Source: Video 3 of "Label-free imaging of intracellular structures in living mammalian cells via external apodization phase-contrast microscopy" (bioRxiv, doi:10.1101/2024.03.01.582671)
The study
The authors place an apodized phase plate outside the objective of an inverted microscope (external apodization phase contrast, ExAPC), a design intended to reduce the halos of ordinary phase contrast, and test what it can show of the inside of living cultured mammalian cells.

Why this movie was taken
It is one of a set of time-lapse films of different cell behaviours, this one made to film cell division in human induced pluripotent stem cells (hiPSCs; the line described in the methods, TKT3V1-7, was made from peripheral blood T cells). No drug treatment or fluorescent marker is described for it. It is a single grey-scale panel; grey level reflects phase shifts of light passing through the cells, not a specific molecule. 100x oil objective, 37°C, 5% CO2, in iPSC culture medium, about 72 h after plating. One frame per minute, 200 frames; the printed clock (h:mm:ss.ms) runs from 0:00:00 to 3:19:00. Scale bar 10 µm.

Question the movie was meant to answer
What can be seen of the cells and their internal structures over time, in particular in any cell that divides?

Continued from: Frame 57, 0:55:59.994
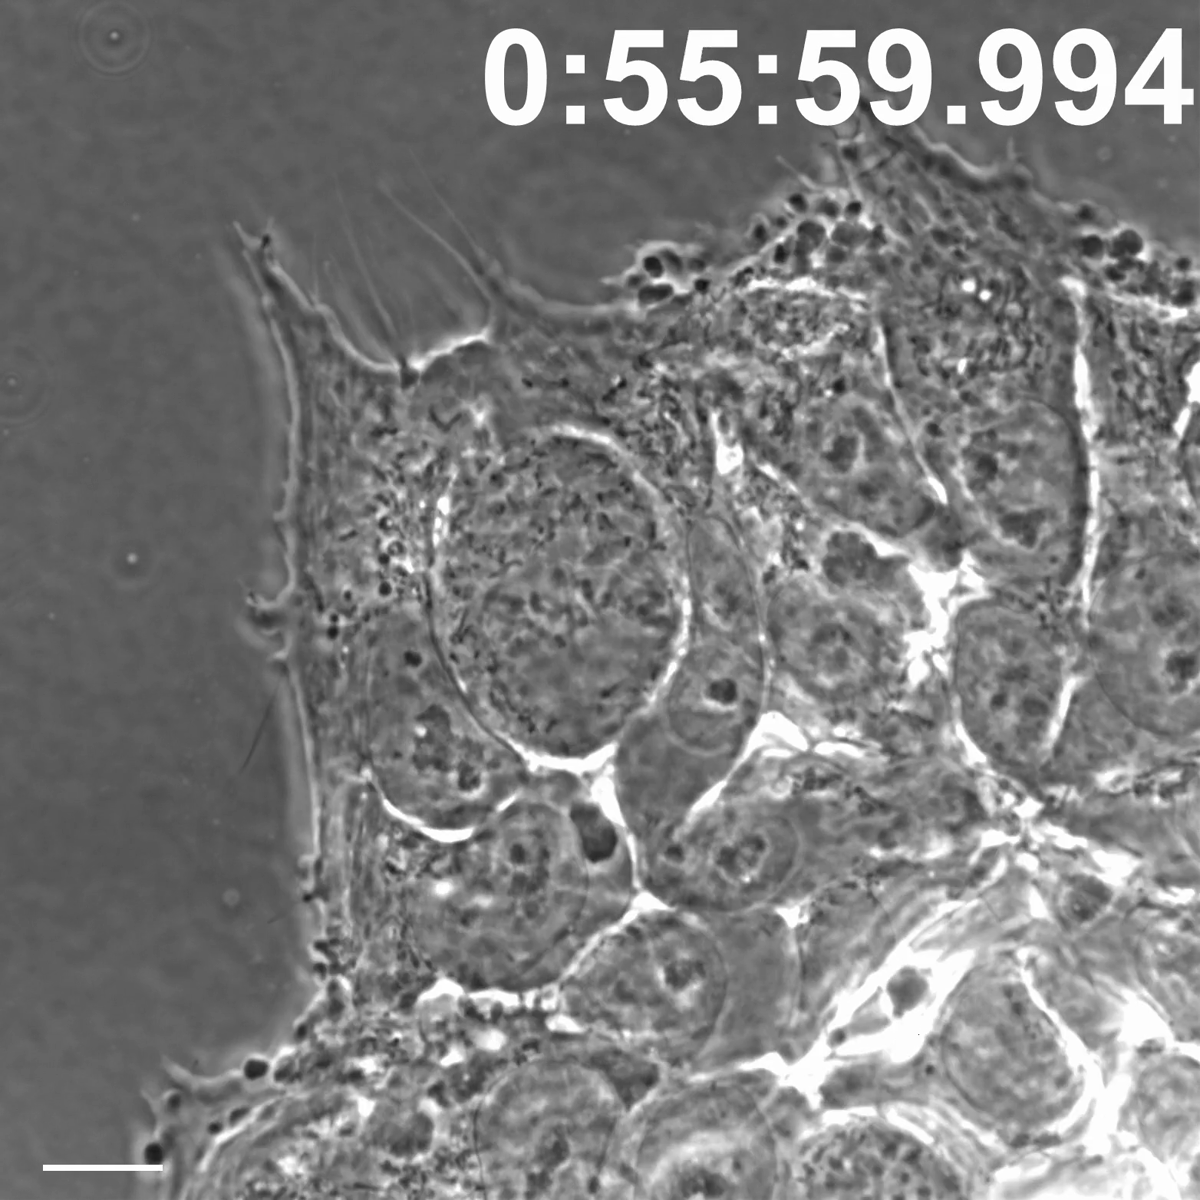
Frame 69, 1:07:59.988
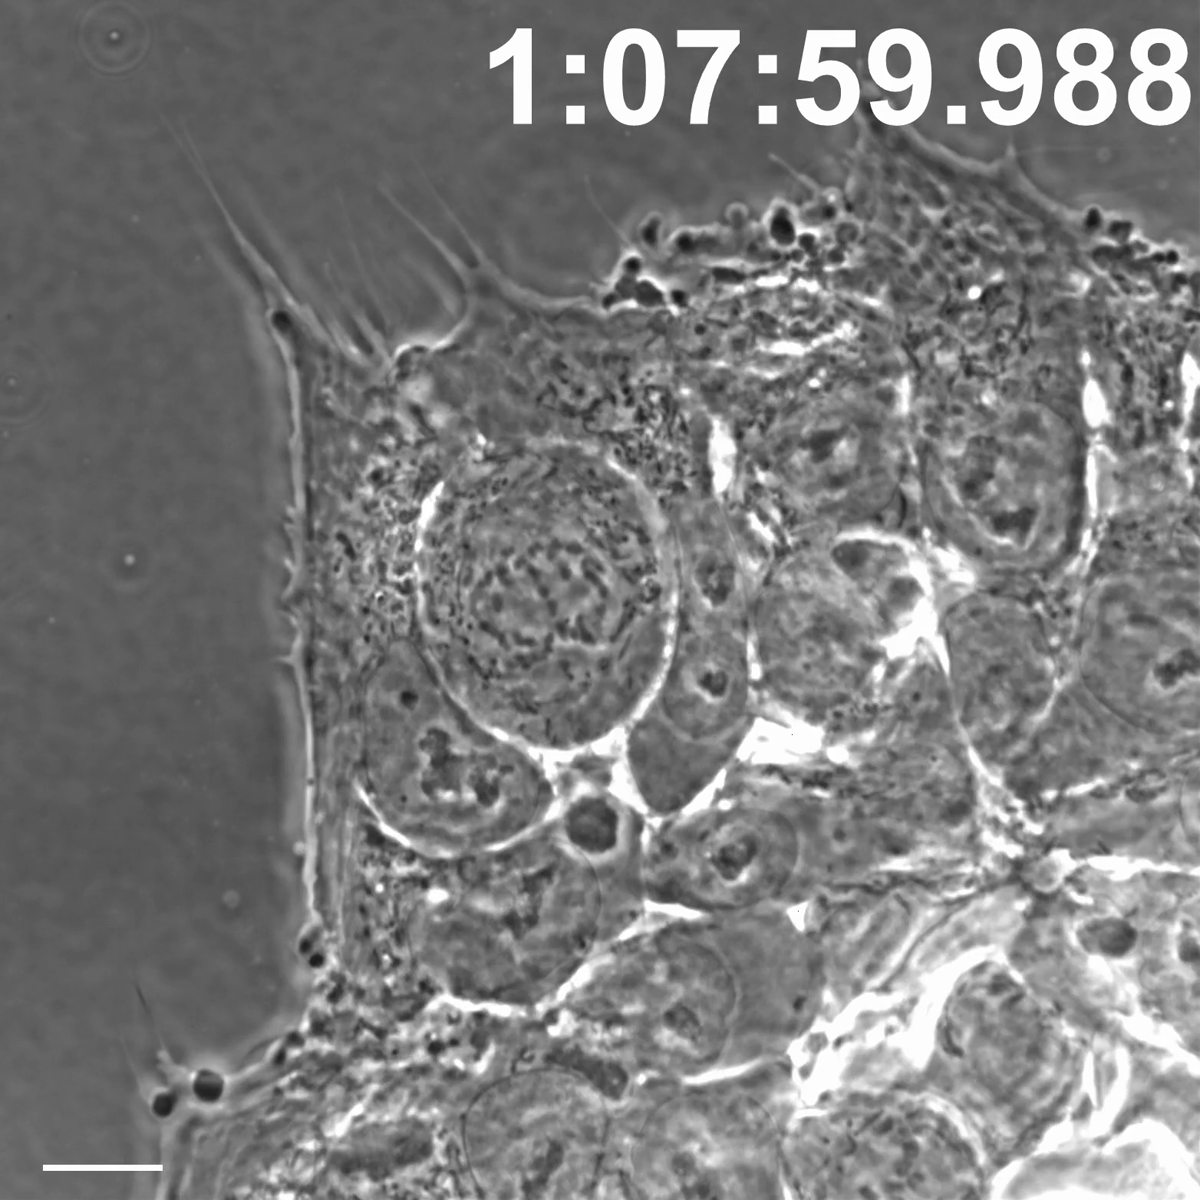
The border cell reaches metaphase and then enters anaphase. From about 62 to 65 minutes its chromosomes stand in a single row across the middle, seen edge-on, with smooth spindle zones above and below and granules and threads pushed to the rim. At 66 minutes the row tilts and loosens, by 67 it opens into a ring of rods, and by 68 minutes two arcs lie about 5 µm apart. So the sister chromatids have probably just separated, a little over 30 minutes after the nucleoli disappeared. In other cells this follows once every kinetochore is attached: the spindle checkpoint is satisfied and separase cleaves cohesin. The cell outline is still nearly circular, so chromosome movement precedes any change of shape.

The second mitotic cell, at the lower border, keeps its dark rods and rounded dome, without a furrow.

Most neighbours keep their nucleoli. Just below the dividing cell, a lobed dense body rounds up, probably a bleb or cell fragment; the dense body deeper in the cleft collapses between 59 and 61 minutes. The upper-left corner withdraws late in the interval, leaving long, probably adhesive, retraction fibres.

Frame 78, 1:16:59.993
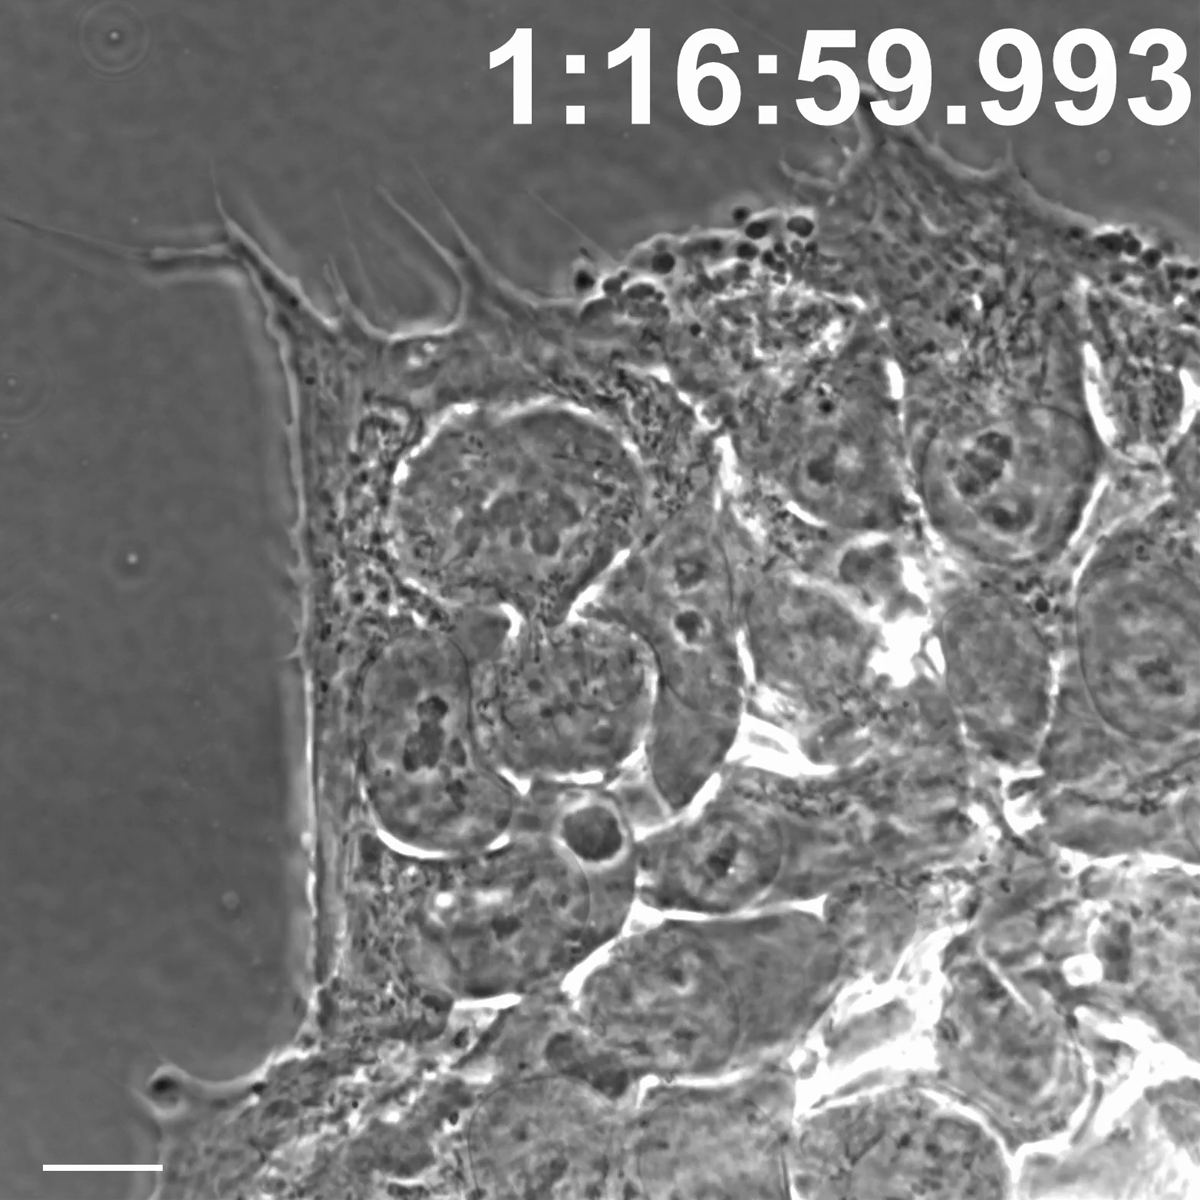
The border cell completes anaphase and is dividing in two. Two chromosome sets move apart: their arcs are roughly 12 µm apart by 73 minutes, with a smooth, nearly rod-free midzone between them. In the upper set the arms trail back toward the midzone as dark rods, most clearly at 73–75 minutes, as expected when kinetochores are pulled poleward first; the lower set is less crisp. The cell lengthens from about 70 to 73 minutes, a shallow waist appears by 74, and by 76–77 minutes a deep furrow leaves only a narrow neck. In other cells, Ect2 relocates at anaphase to the midzone and activates RhoA, which drives an actomyosin ring [PMC3763371]. By 77 minutes the upper set has merged into a lobed, compact mass. The upper daughter looks larger, though differing height could contribute.

The flanking neighbours bulge into the furrow, the left one with a wedge of cytoplasm, probably keeping contact as the waist narrows; its nucleus lengthens alongside. The dense round body below the daughters persists, and the lower-border cell is still rounded with condensed rods.

At the free edge, the upper-left corner advances again, sending a long thin process outward by 76 minutes.

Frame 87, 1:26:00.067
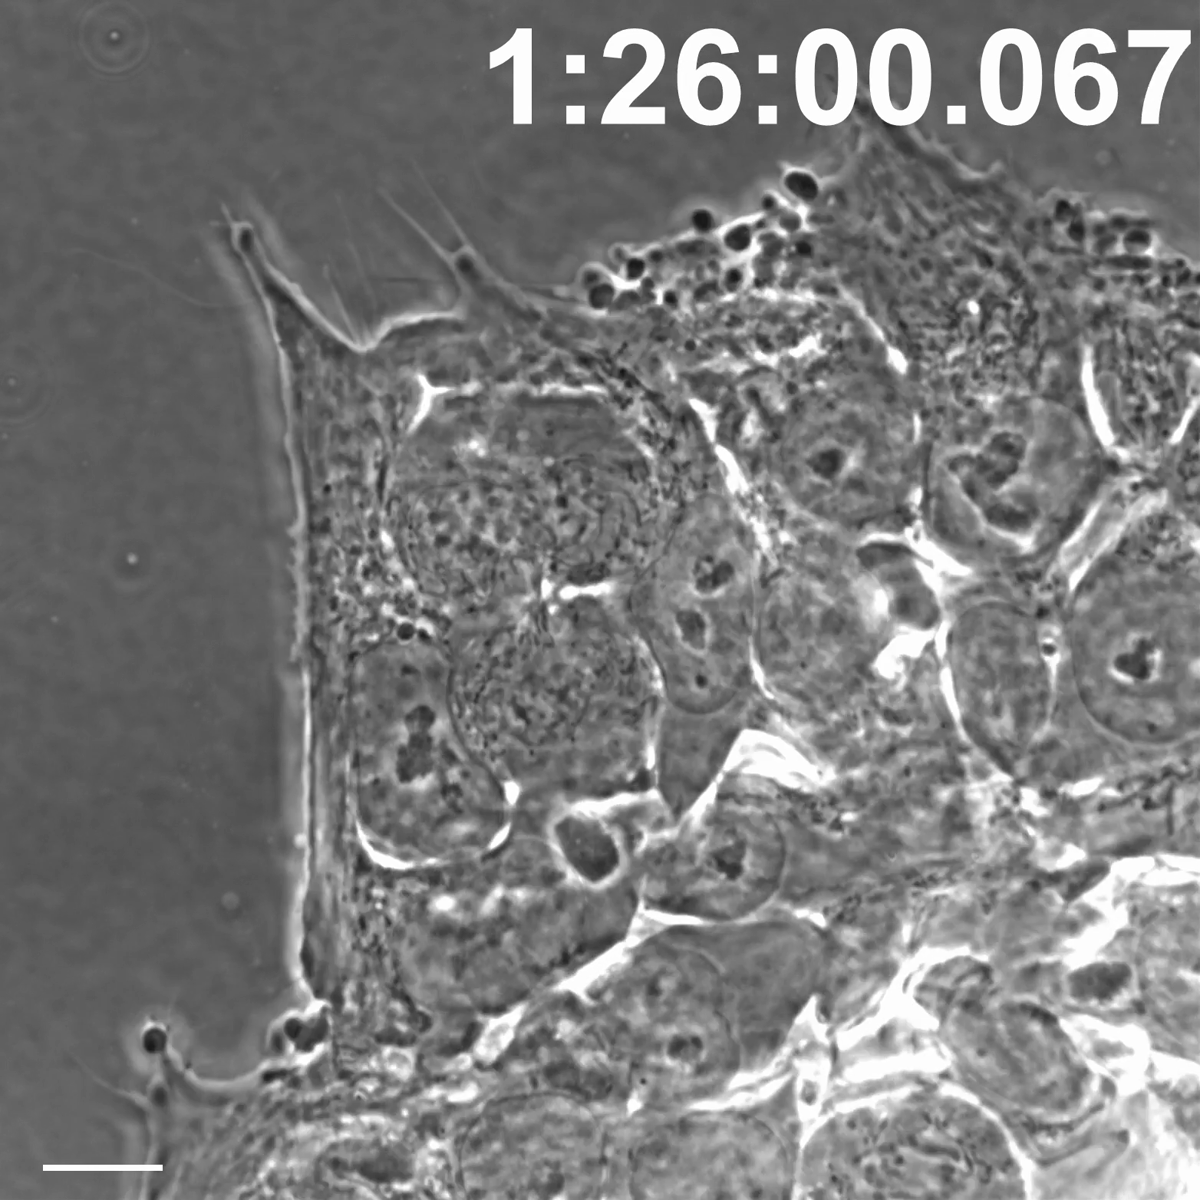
The two daughters are finishing furrow ingression and leaving mitosis. At 1:17–1:19 the upper chromosome set is a compact, lobed crescent facing the furrow; by about 1:21 it loses contrast into a granular zone, which fits chromatin decondensation. The neck narrows to a small streaked bridge by 1:20–1:22; the streaks are probably bundled midzone microtubules or folded membrane, with no distinct midbody or abscission. The daughters' steep rims then fade as they re-spread, as expected when Cdk1 activity falls, cortical tension relaxes and adhesion recovers.

The lower daughter pushes out a small dense bleb on the side away from the furrow at 1:18, gone by 1:20. In other cells, such polar blebs release pressure during cytokinesis. By 1:26 granules and threads crowd toward the bridge, and a few dark spots appear in the upper daughter's two-lobed granular zone, perhaps the first nucleoli; no envelope is clear yet.

The second mitotic cell, at the lower border, still shows dark rods in a rounded dome and has not furrowed. The dense body below the daughters becomes angular but persists. Blebs enlarge along the upper border and return at the lower-left corner.

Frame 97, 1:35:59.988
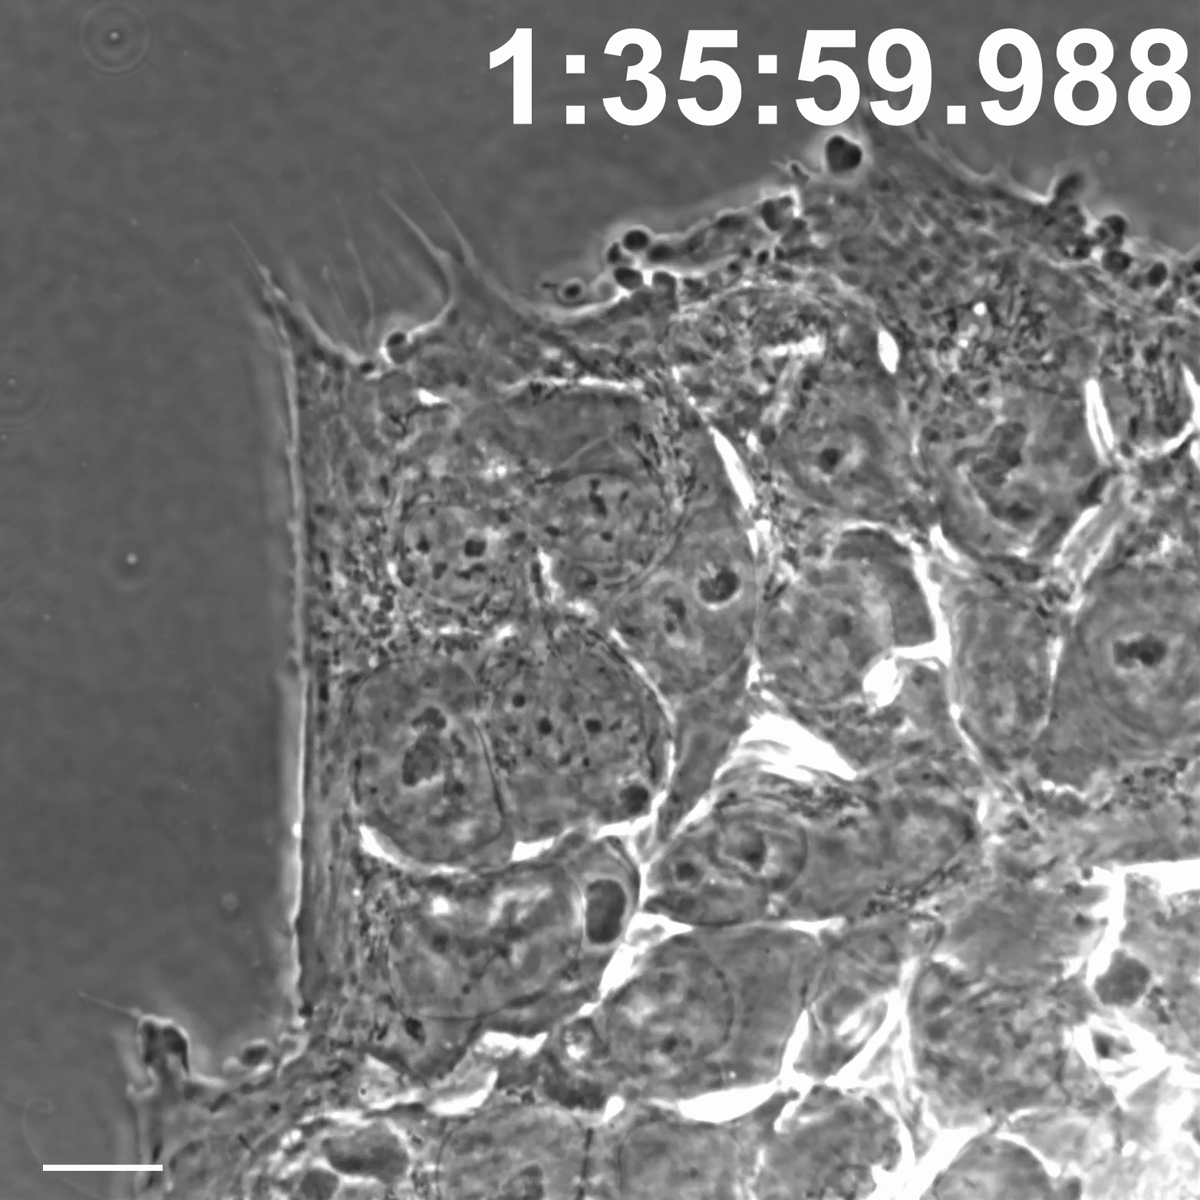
A second cell divides while the first daughters rebuild nuclei. At the lower border of the field, the rounded cell with condensed rods shows a clear midzone between two dark clusters at about 1:29; its dome dents at 1:30, is deeply cleft by 1:31 and forms two rounded bodies by 1:33. So it divides about 16 minutes after the border cell, though the image border hides much of its anaphase.

In the first pair, dense spots become distinct by about 1:28 in the upper daughter and 1:30–1:31 in the lower, some 12–16 minutes after furrowing, and by 1:36 they lie in smoother, rounded zones. They are probably new nucleoli: as Cdk1 activity falls, rRNA synthesis resumes and several small bodies form before fusing, in other cells. A thin envelope-like outline surrounds one zone in the upper daughter. Its two spotted zones could be one lobed nucleus or separate nuclei.

The lower daughter broadens against both flanking neighbours, narrowing the right one's tail. The bridge's streaks fade, but abscission is not resolved. The dense body below elongates and gains a curved rim from about 1:33, perhaps as a neighbour wraps it. Blebbing persists along the upper border.

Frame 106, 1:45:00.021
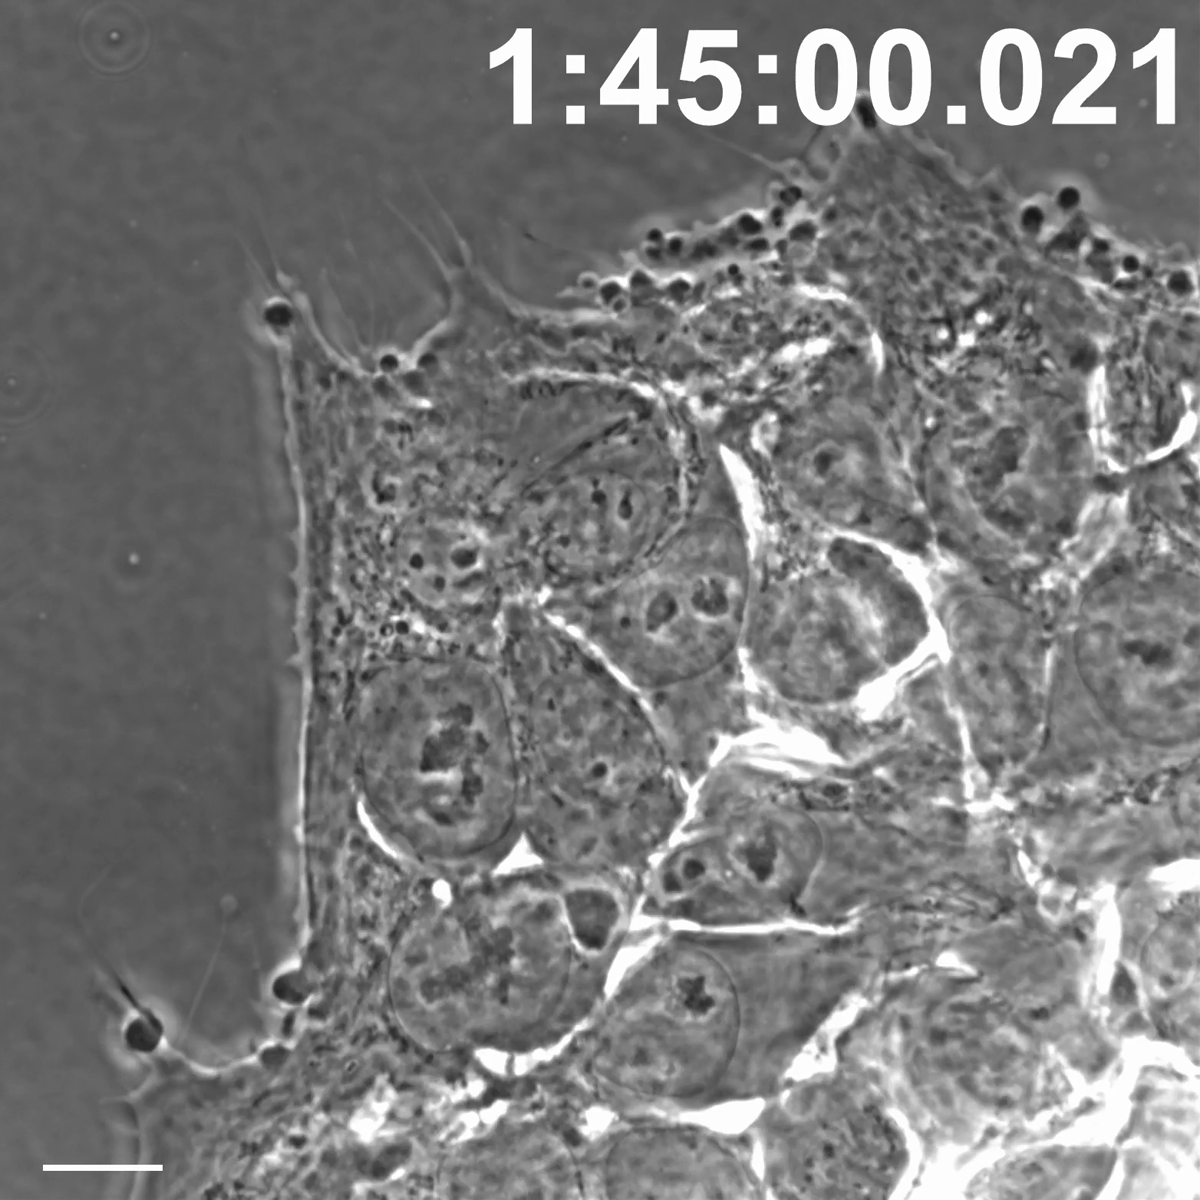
The daughters are settling into early interphase, and the upper one now shows fewer, larger nucleoli. Several small spots per zone at 1:36 become about two bodies in each by 1:45, fitting coalescence as rRNA synthesis resumes, although focus could hide some. Its two zones stay apart, so a lobed nucleus or two nuclei both remain possible. The lower daughter narrows into a wedge while its left neighbour broadens, reversing its earlier spreading. Its spots fade to about one clear body, so its nuclear progress is less certain, and abscission is still unresolved.

Deeper in the colony, cells close gaps. A small bright-rimmed profile shrinks from 1:38 and is gone by about 1:42, while smooth neighbouring cytoplasm occupies its place, suggesting retraction and spreading. Nucleoli sharpen in a nearby interphase nucleus as bright folds over it fade, probably through cell flattening or refocusing.

The dense body rounds, then turns angular between neighbours, but is not visibly digested. Round blebs reappear at both left-hand corners by 1:44–1:45, continuing the local blebbing cycles.

